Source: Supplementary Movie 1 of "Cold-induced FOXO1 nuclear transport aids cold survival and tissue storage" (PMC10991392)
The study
The authors ask how cells and animals cope with cold, focusing on the transcription factor FOXO1, in human cells, ground squirrel cells, mice, donor tissue and zebrafish larvae.

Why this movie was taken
It belongs to the zebrafish cold-survival test. Fertilized eggs were injected with 25 ng of control morpholino or a morpholino against foxo1a, an antisense oligonucleotide that represses the gene. According to the on-screen title, larvae at 72 h post fertilization were held at 4 °C for 10 h, then at 22 °C for 1.5 h (the methods give rewarming as 28 °C for 2 h). Six panels: top row of three, control; bottom row of three, Foxo1a MO. Green fluorescence; the line is not stated for the movie, but the paper lists Tg(myl7:EGFP), a heart-muscle reporter, so the bright green structure is probably the heart. Scale bar 200 µm. No clock is printed; frame interval and playback speed are not given.

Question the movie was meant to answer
After cold exposure and rewarming, how do larvae with repressed foxo1a compare with controls in the labelled structure and its surroundings?

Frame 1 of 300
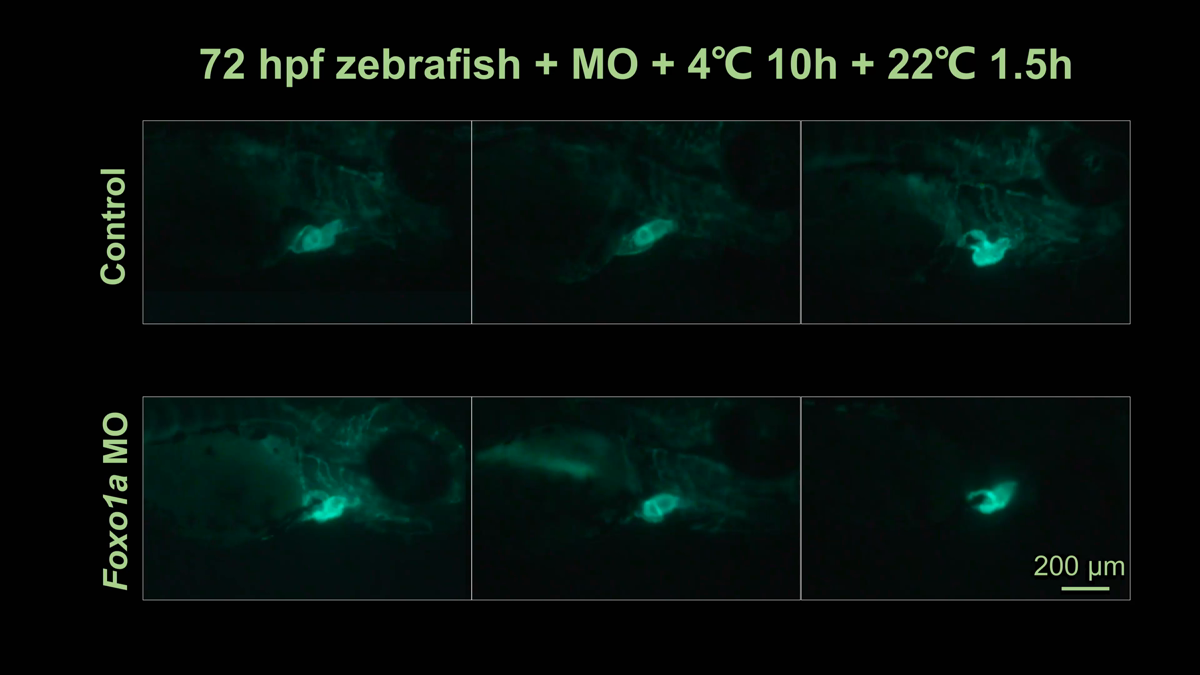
The system is the early larval zebrafish heart, an atrium feeding a ventricle beneath the head, just in front of the yolk. At this age a pacemaker in the inflow region normally starts each beat; calcium entry and release shorten the cardiomyocytes, and valves direct blood toward the pharyngeal arches. Cold is known to slow ion channels, pumps and ATP production, so rewarming tests whether heart cells kept enough ionic balance and energy to resume coordinated contraction. FOXO1 factors in other systems switch on stress-defence and autophagy genes; the morpholino asks whether larvae need foxo1a to come through the cold.

These larvae have already been chilled and rewarmed. All six keep a compact, strongly labelled heart, with no gross loss of heart tissue in either group. Several hearts show bright walls around a dimmer interior, as expected of a hollow muscular chamber; their differing outlines could reflect beat phase, orientation or deformation. Five larvae also show fine strands around the arches and behind the eye, probably vessels, which a purely myl7-driven reporter would not explain. The third foxo1a larva shows almost only heart, so its line, expression or exposure may differ. One frame cannot reveal whether any heart is beating or blood is flowing.

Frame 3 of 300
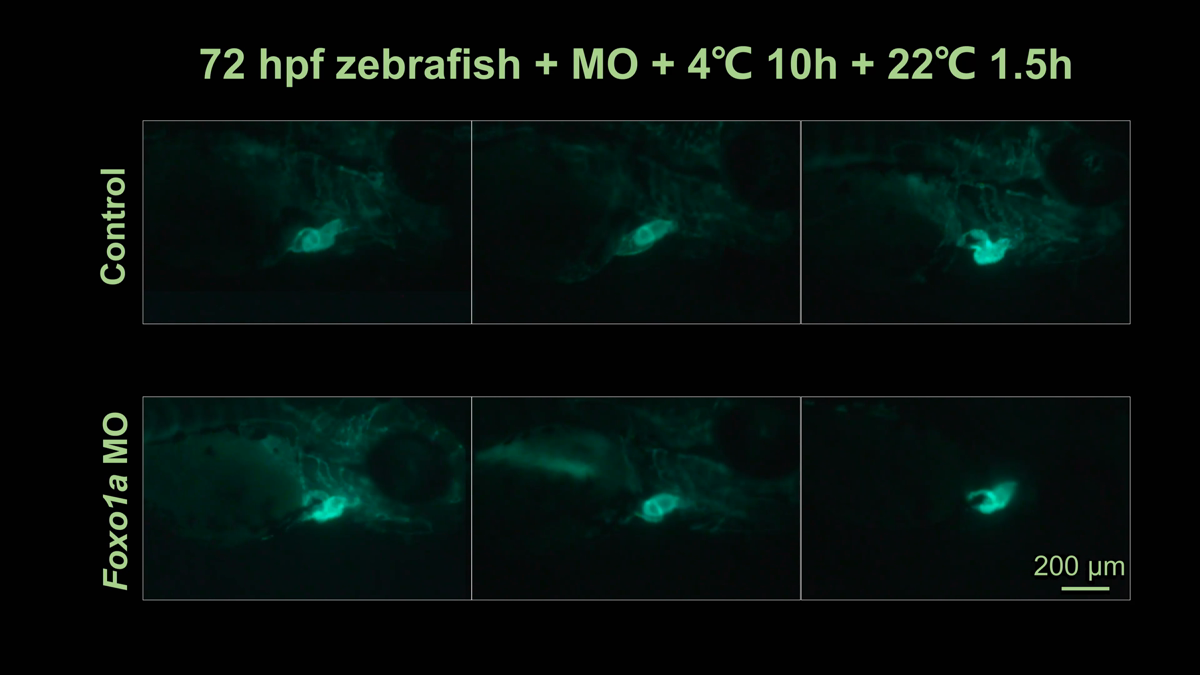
At least one larval heart is already beating after the cold: within these two frame steps the third control's compact part, probably the ventricle, draws in on its yolk side while the thin arch beside it, probably the atrium, broadens. One chamber emptying as its neighbour fills is what a coordinated beat would produce, driven by calcium release and shortening in ventricular cardiomyocytes. The vessel-like strands around it hold still, so the heart deforms rather than drifts.

The first control heart also reshapes, its thin yolk-side wall dropping as the ring-like chamber beside it rounds up, and the second foxo1a-morpholino heart shifts its inner wall slightly. The second control and the first and third foxo1a hearts look still.

Stillness over two steps is not arrest, since larval hearts at this age beat about 170 times per minute at 27 °C (PMC13262856) and the frame interval here is unknown; a pause between beats would look the same. Movement is present in both groups, so nothing yet separates foxo1a repression from control.

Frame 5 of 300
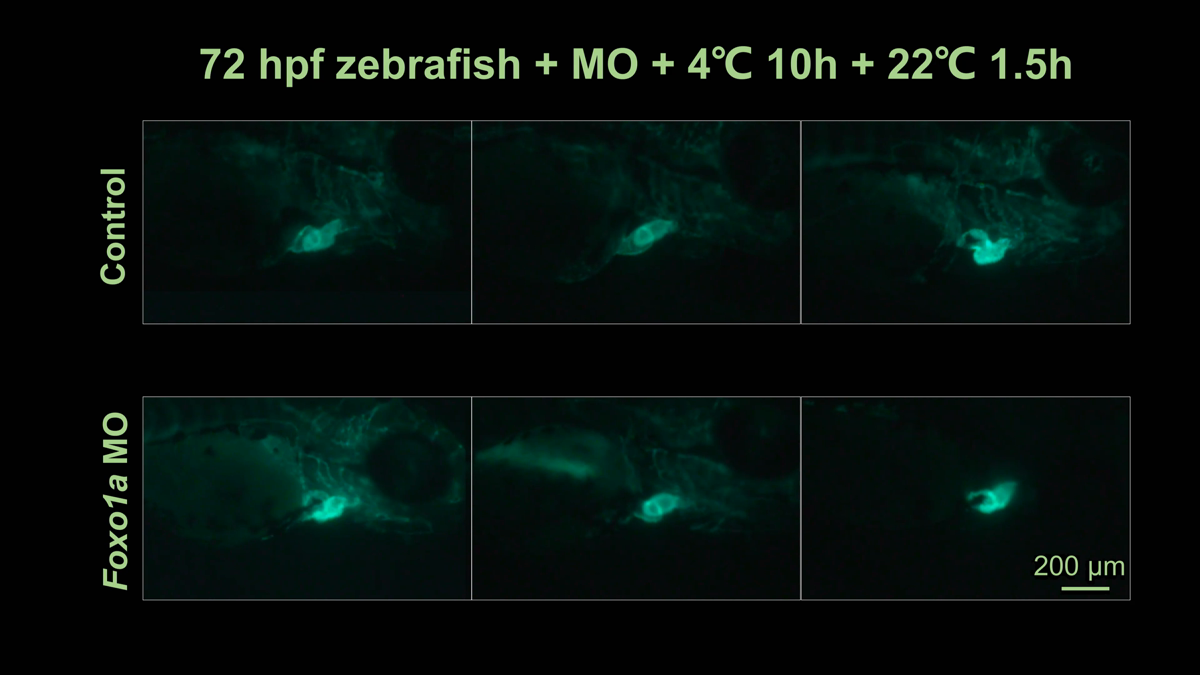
The hearts are passing through different phases of their own beats. The first control heart returns to its starting shape, its thin yolk-side wall bowing out again and its ring narrowing, so the reshaping seen two steps earlier has reversed as a beat should. The third control's compact part stays drawn in, as expected if the ventricle is still emptied and waiting to refill. The second control's ring begins to shift toward the yolk, and the second foxo1a-morpholino heart moves its inner wall a little further.

The first foxo1a heart holds its shape, and the third changes only slightly. These two could be resting between beats, beating weakly, or not recovering; a few frames cannot tell.

Six hearts out of step with each other fit independent pacemakers in separate larvae rather than a shared jolt of the preparation. Muscle that shortens and then recovers its shape must be both releasing calcium and taking it back up, so at least this control heart has probably regained that cycle after the cold.

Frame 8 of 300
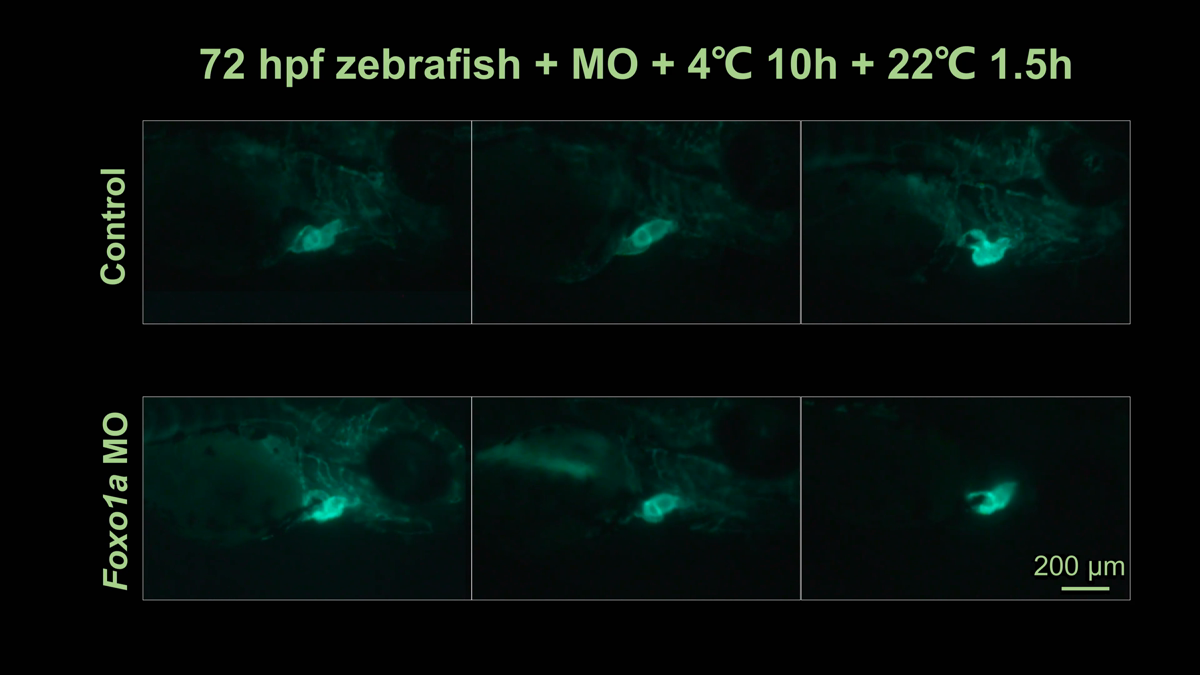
The third control heart completes a full beat: its compact part swells back toward the yolk while the thin arch narrows, restoring the shape it had in the first frame. The arch, probably the atrium, has emptied as the ventricle refilled, so chamber coordination survived the cold in this larva. In the second control the ring-like chamber enlarges and shifts toward the yolk, probably the same filling step.

The foxo1a-morpholino hearts move too. In the third, the curved chamber opens around its dim interior as the lower wall shifts outward and toward the yolk, while the tip of the tapered part stays in place. In the second, the inner wall swings back to where it began. Both hearts therefore deform rather than drift, and their cardiomyocytes can probably still cycle calcium. The first foxo1a heart changes only faintly, and the first control is between movements.

The dim interior is unlabelled, so blood flow cannot be judged. These foxo1a movements look smaller than those of the second and third controls, but one cycle is too little to call a group difference.

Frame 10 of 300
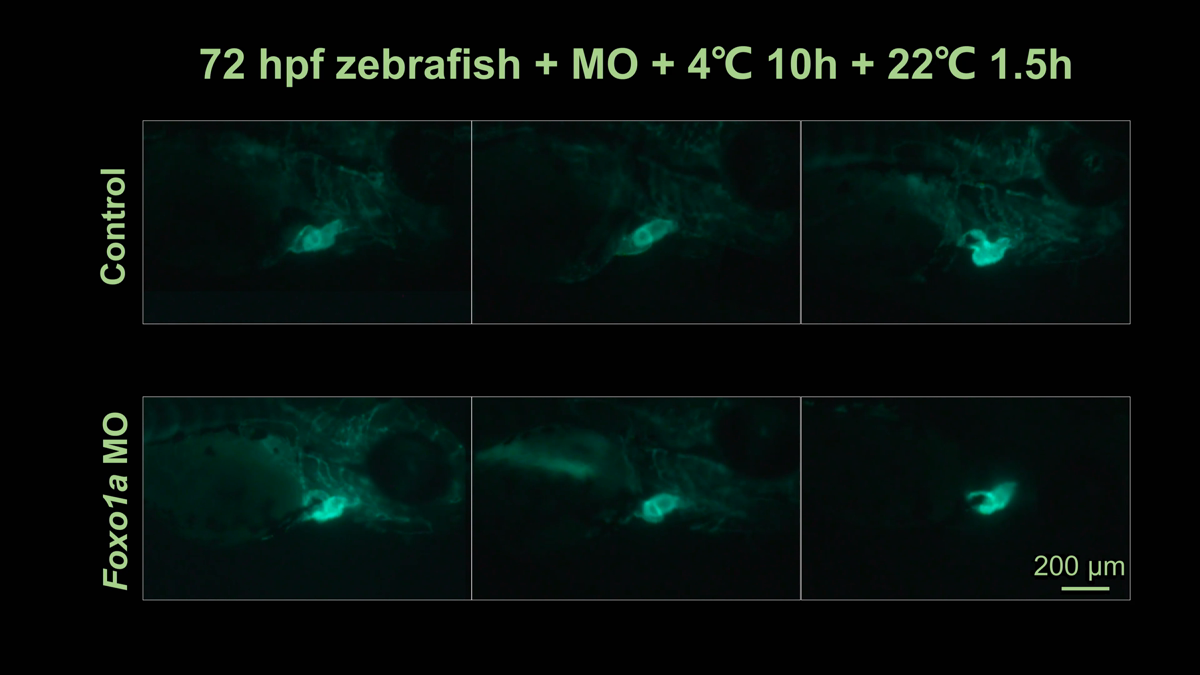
Most of the hearts are caught in a held phase between movements. The third control's compact part stays filled, and the third foxo1a-morpholino heart stays in the slightly opened shape it reached earlier, its curved wall still surrounding the dim interior. In both, calcium is probably low and the muscle relaxed before the next beat. The first control and the first and second foxo1a hearts also keep their shape.

The second control is the exception. Its enlarged ring has begun to shrink back toward the head, as expected if a filled ventricle is starting to empty.

This pause is not arrest, because several of these hearts moved and recovered within the previous few frames, and they belong to both groups. For the third foxo1a heart, a return stroke followed by a repeat would still be needed to separate active beating from a single passive displacement. The first foxo1a heart has so far shown the least movement, which could be a long rest, weak contraction or an unfavourable view.

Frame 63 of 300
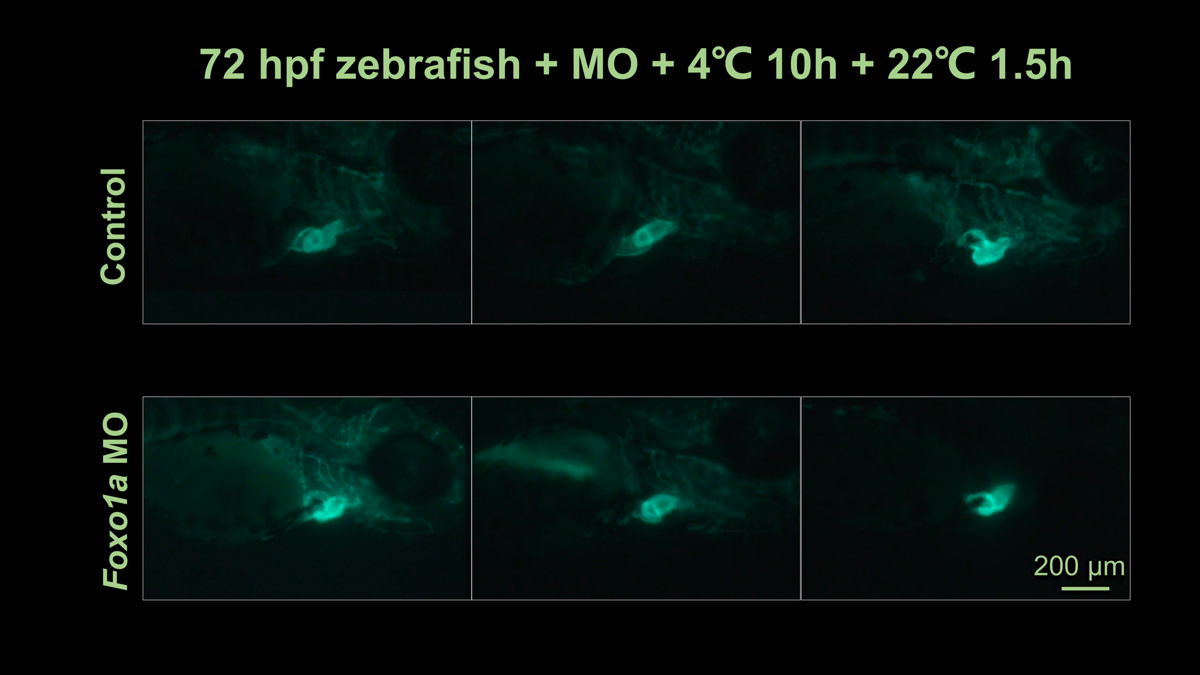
All six hearts are now clearly beating, each repeating the same wall movement about four to six times over this stretch. The rhythms differ: about nine frames per beat in the third control, ten to eleven in the first and second controls and in the second and third foxo1a-morpholino hearts, and about twelve in the first foxo1a heart. Regular repetition rules out a one-off passive shift, so pacemaking and calcium cycling have probably resumed in every larva after the cold.

The strokes differ more than the rhythm. In the controls the most mobile parts of the wall travel about 9 to 15 µm per beat; in the foxo1a hearts only about 3 to 5 µm, least in the first. In the first and second controls the ring-like chamber visibly enlarges and shrinks, whereas the foxo1a chambers mostly flex at one wall.

A weaker stroke with a near-normal rhythm would fit impaired contraction rather than failed pacemaking. Orientation and focus could hide part of a stroke, and three larvae per group is few. All hearts keep their size and labelling.

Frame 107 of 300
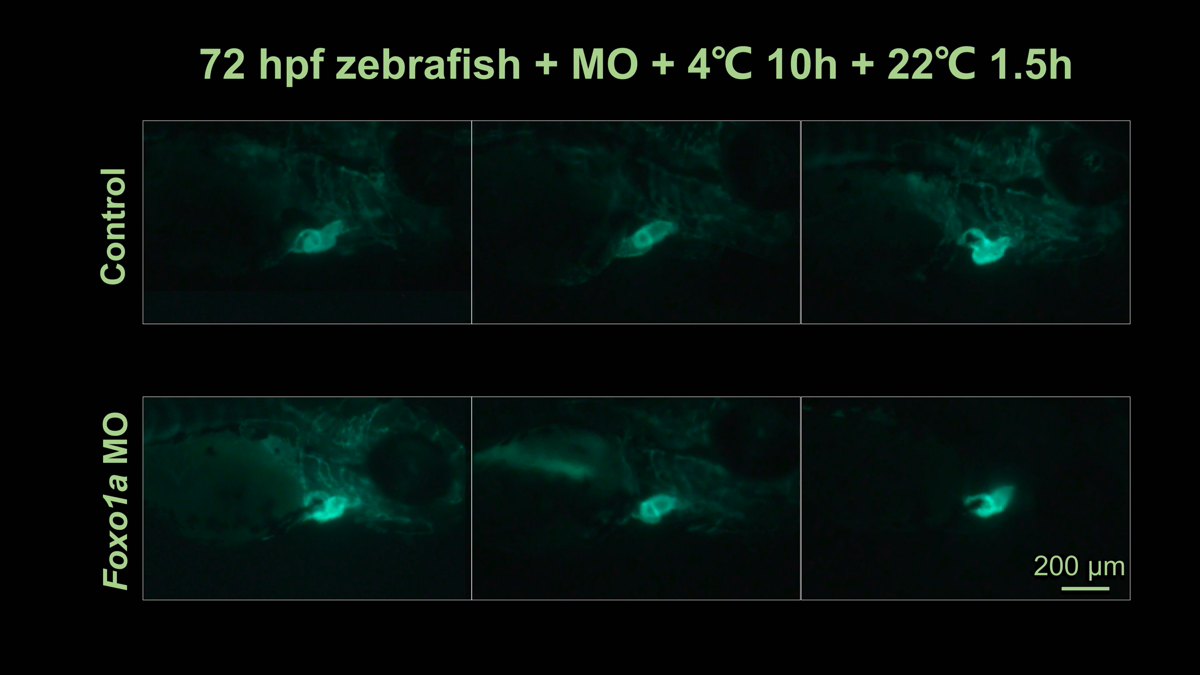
The hearts hold a steady state, each keeping its own rhythm for another four or five beats without recovering further or failing. The second and third controls still make wide strokes, about 15 and 12 µm at the most mobile parts of the wall, and the foxo1a-morpholino hearts stay at about 3 to 5 µm. The first control is weaker here, near 6 µm, little above the strongest foxo1a heart, so the groups differ in tendency rather than by a wide gap.

The third foxo1a heart is caught with its curved wall drawn in. The opening of its dim interior toward the yolk has been there from the start and is not new dilation. The whole heart, tapered tip included, is also sliding slowly toward the belly, so small changes in position should not be read as changes in resting shape.

No heart loses label or visibly swells, and the strands around the arches persist. Movement in both groups argues against all-or-none cardiac arrest caused by foxo1a repression; weaker contraction is the more likely effect, if there is one.

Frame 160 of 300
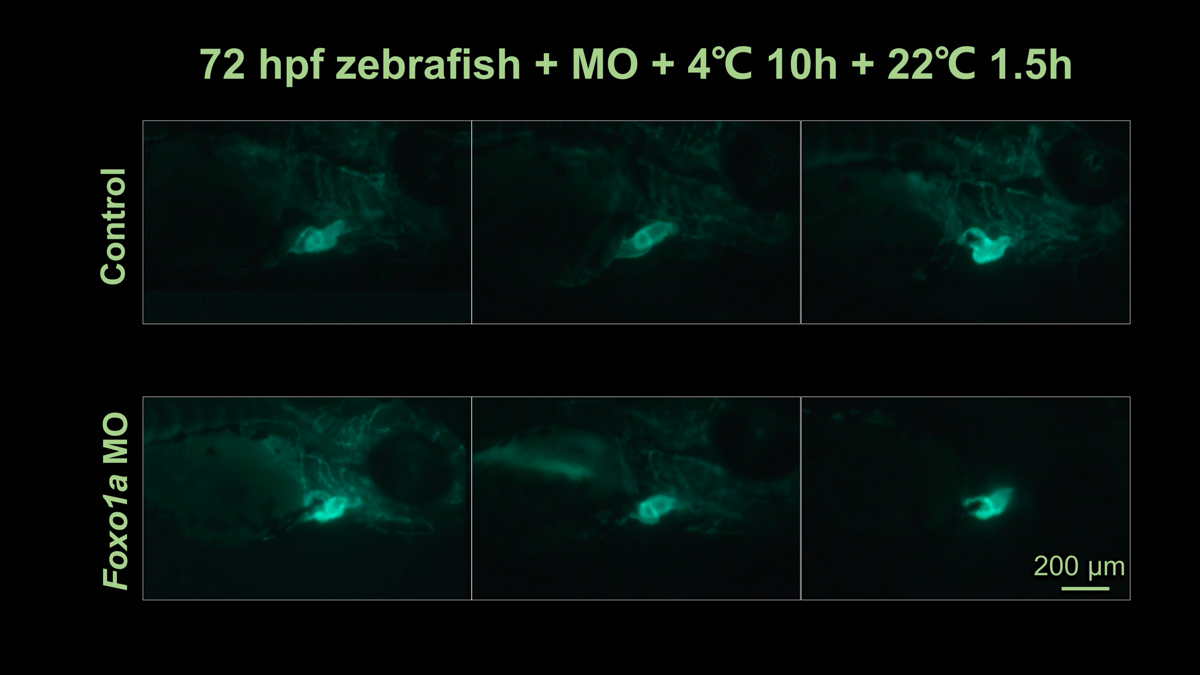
The hearts in both groups continue at the same rhythm and the same stroke, with neither further recovery nor decline after the cold. The controls' most mobile walls again travel about 7 to 12 µm per beat and those of the foxo1a-morpholino hearts about 3 to 5 µm. Because the difference persists over about a dozen or more beats, it is not a matter of catching hearts at different phases.

In the third foxo1a heart, the curved wall is drawn in around its dim interior while the tapered part changes little. The interior stays open toward the yolk throughout the beat, so this is probably how the chamber lies in the plane of view, with its near or far wall out of sight. In the first control, the thin yolk-side wall bows out beside a narrow ring, the shape it holds for most of each beat before a brief rounding.

The steadiness suggests that energy supply and calcium handling are meeting demand at each heart's own level. No heart visibly swells or loses label. Output remains unmeasured, since blood is not labelled.

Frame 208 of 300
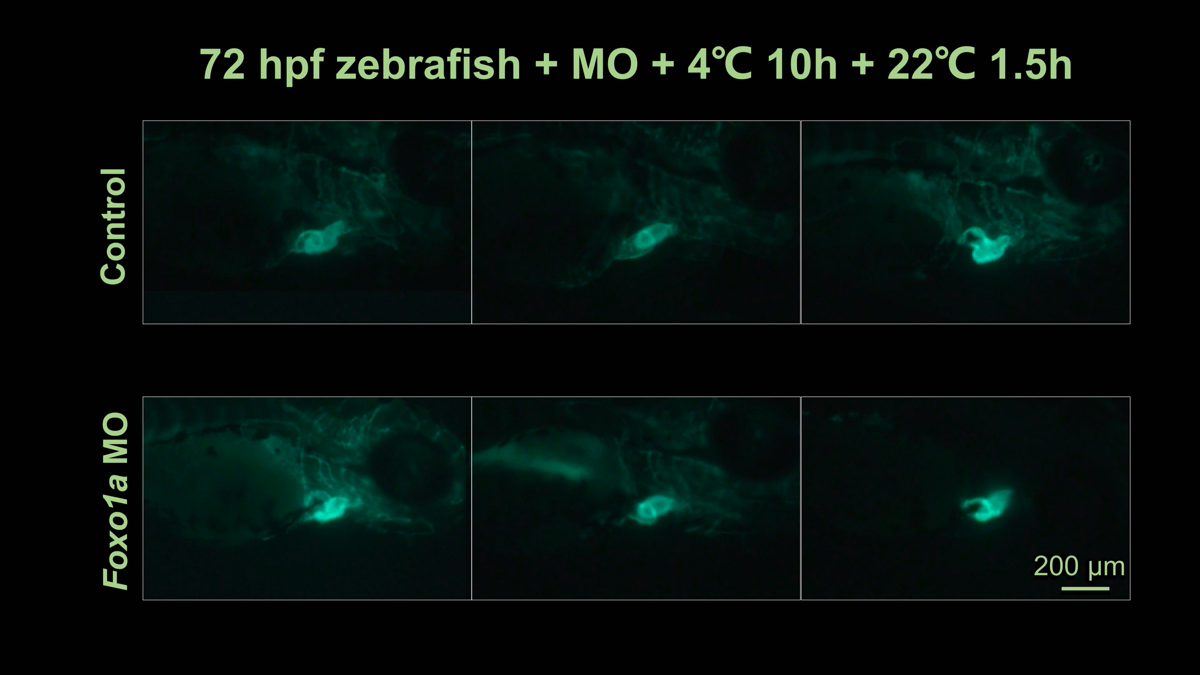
Each heart keeps beating at its established level, with no visible further recovery or failure. The third foxo1a-morpholino heart has just come out of its brief widened phase: a moment earlier the lower wall stood outward, and it has now drawn back around the dim interior while the tapered part keeps its length. Cardiomyocytes have probably just shortened after a short relaxation.

The first control heart is caught in its own brief phase, with the thin yolk-side wall drawn in and the ring beside it rounded. The thin wall is probably atrium squeezing blood into a filling ventricle, and the third control's compact part is in the same filled phase.

The second heart in each group beats as regularly as the others, the control through about 13 µm and the foxo1a heart through about 4 µm. Across the groups the strokes remain about 8 to 13 µm in controls and 3 to 5 µm in foxo1a larvae.

No heart swells or loses label, so the groups resemble each other in gross structure while differing in how far the walls move. Blood flow remains unmeasured.

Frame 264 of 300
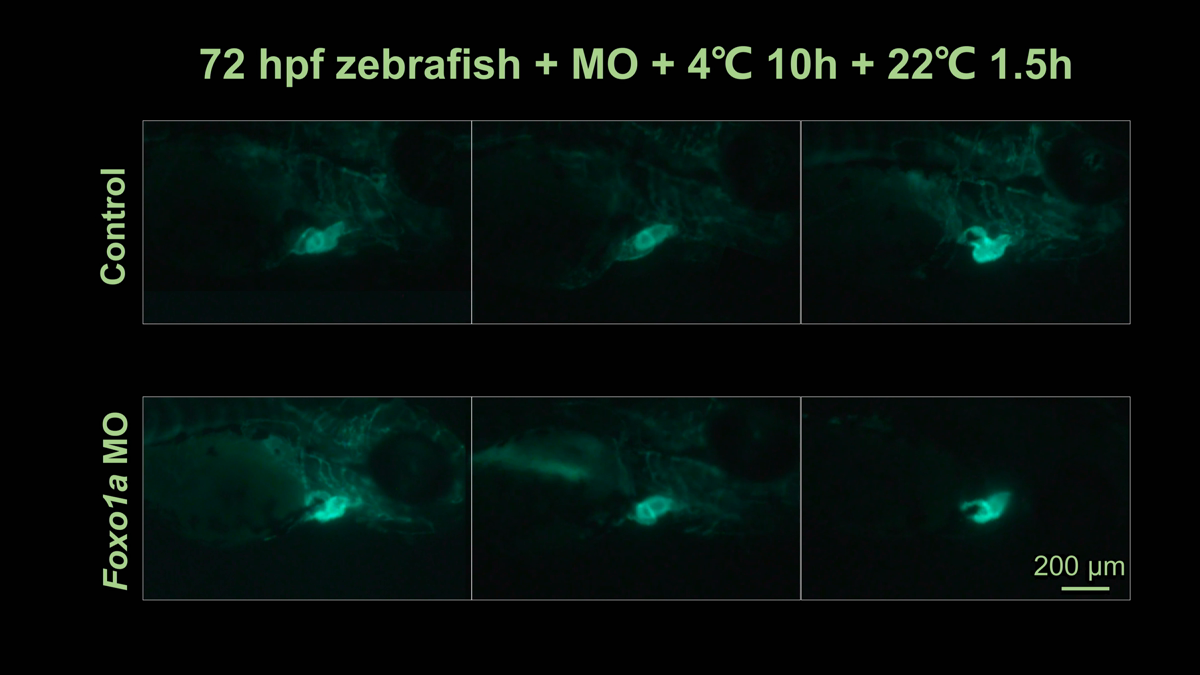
The hearts remain in the same steady working state, each completing about five more beats with no sign of recovery or failure. In the third foxo1a-morpholino larva, the curved wall passed through its wide phase a few frames ago and is now drawn in and more notched around a smaller dim interior. This is one phase of a repeating beat rather than lasting dilation. The tapered part scarcely moves within the beat, and in the first and second controls too the part nearest the head moves least, so a quiet head-side end is not special to foxo1a repression.

All the other hearts beat as well. The control walls travel about 7 to 15 µm and the foxo1a walls about 3 to 6 µm, with the first foxo1a heart still the weakest. Persistent rhythm suggests that pacemaking and calcium cycling are sustained in every larva, while the smaller strokes point to weaker shortening or a less favourable view.

All six keep their label and general size, so foxo1a repression has not produced visible cardiac collapse here. Pumped volume and survival remain untested.

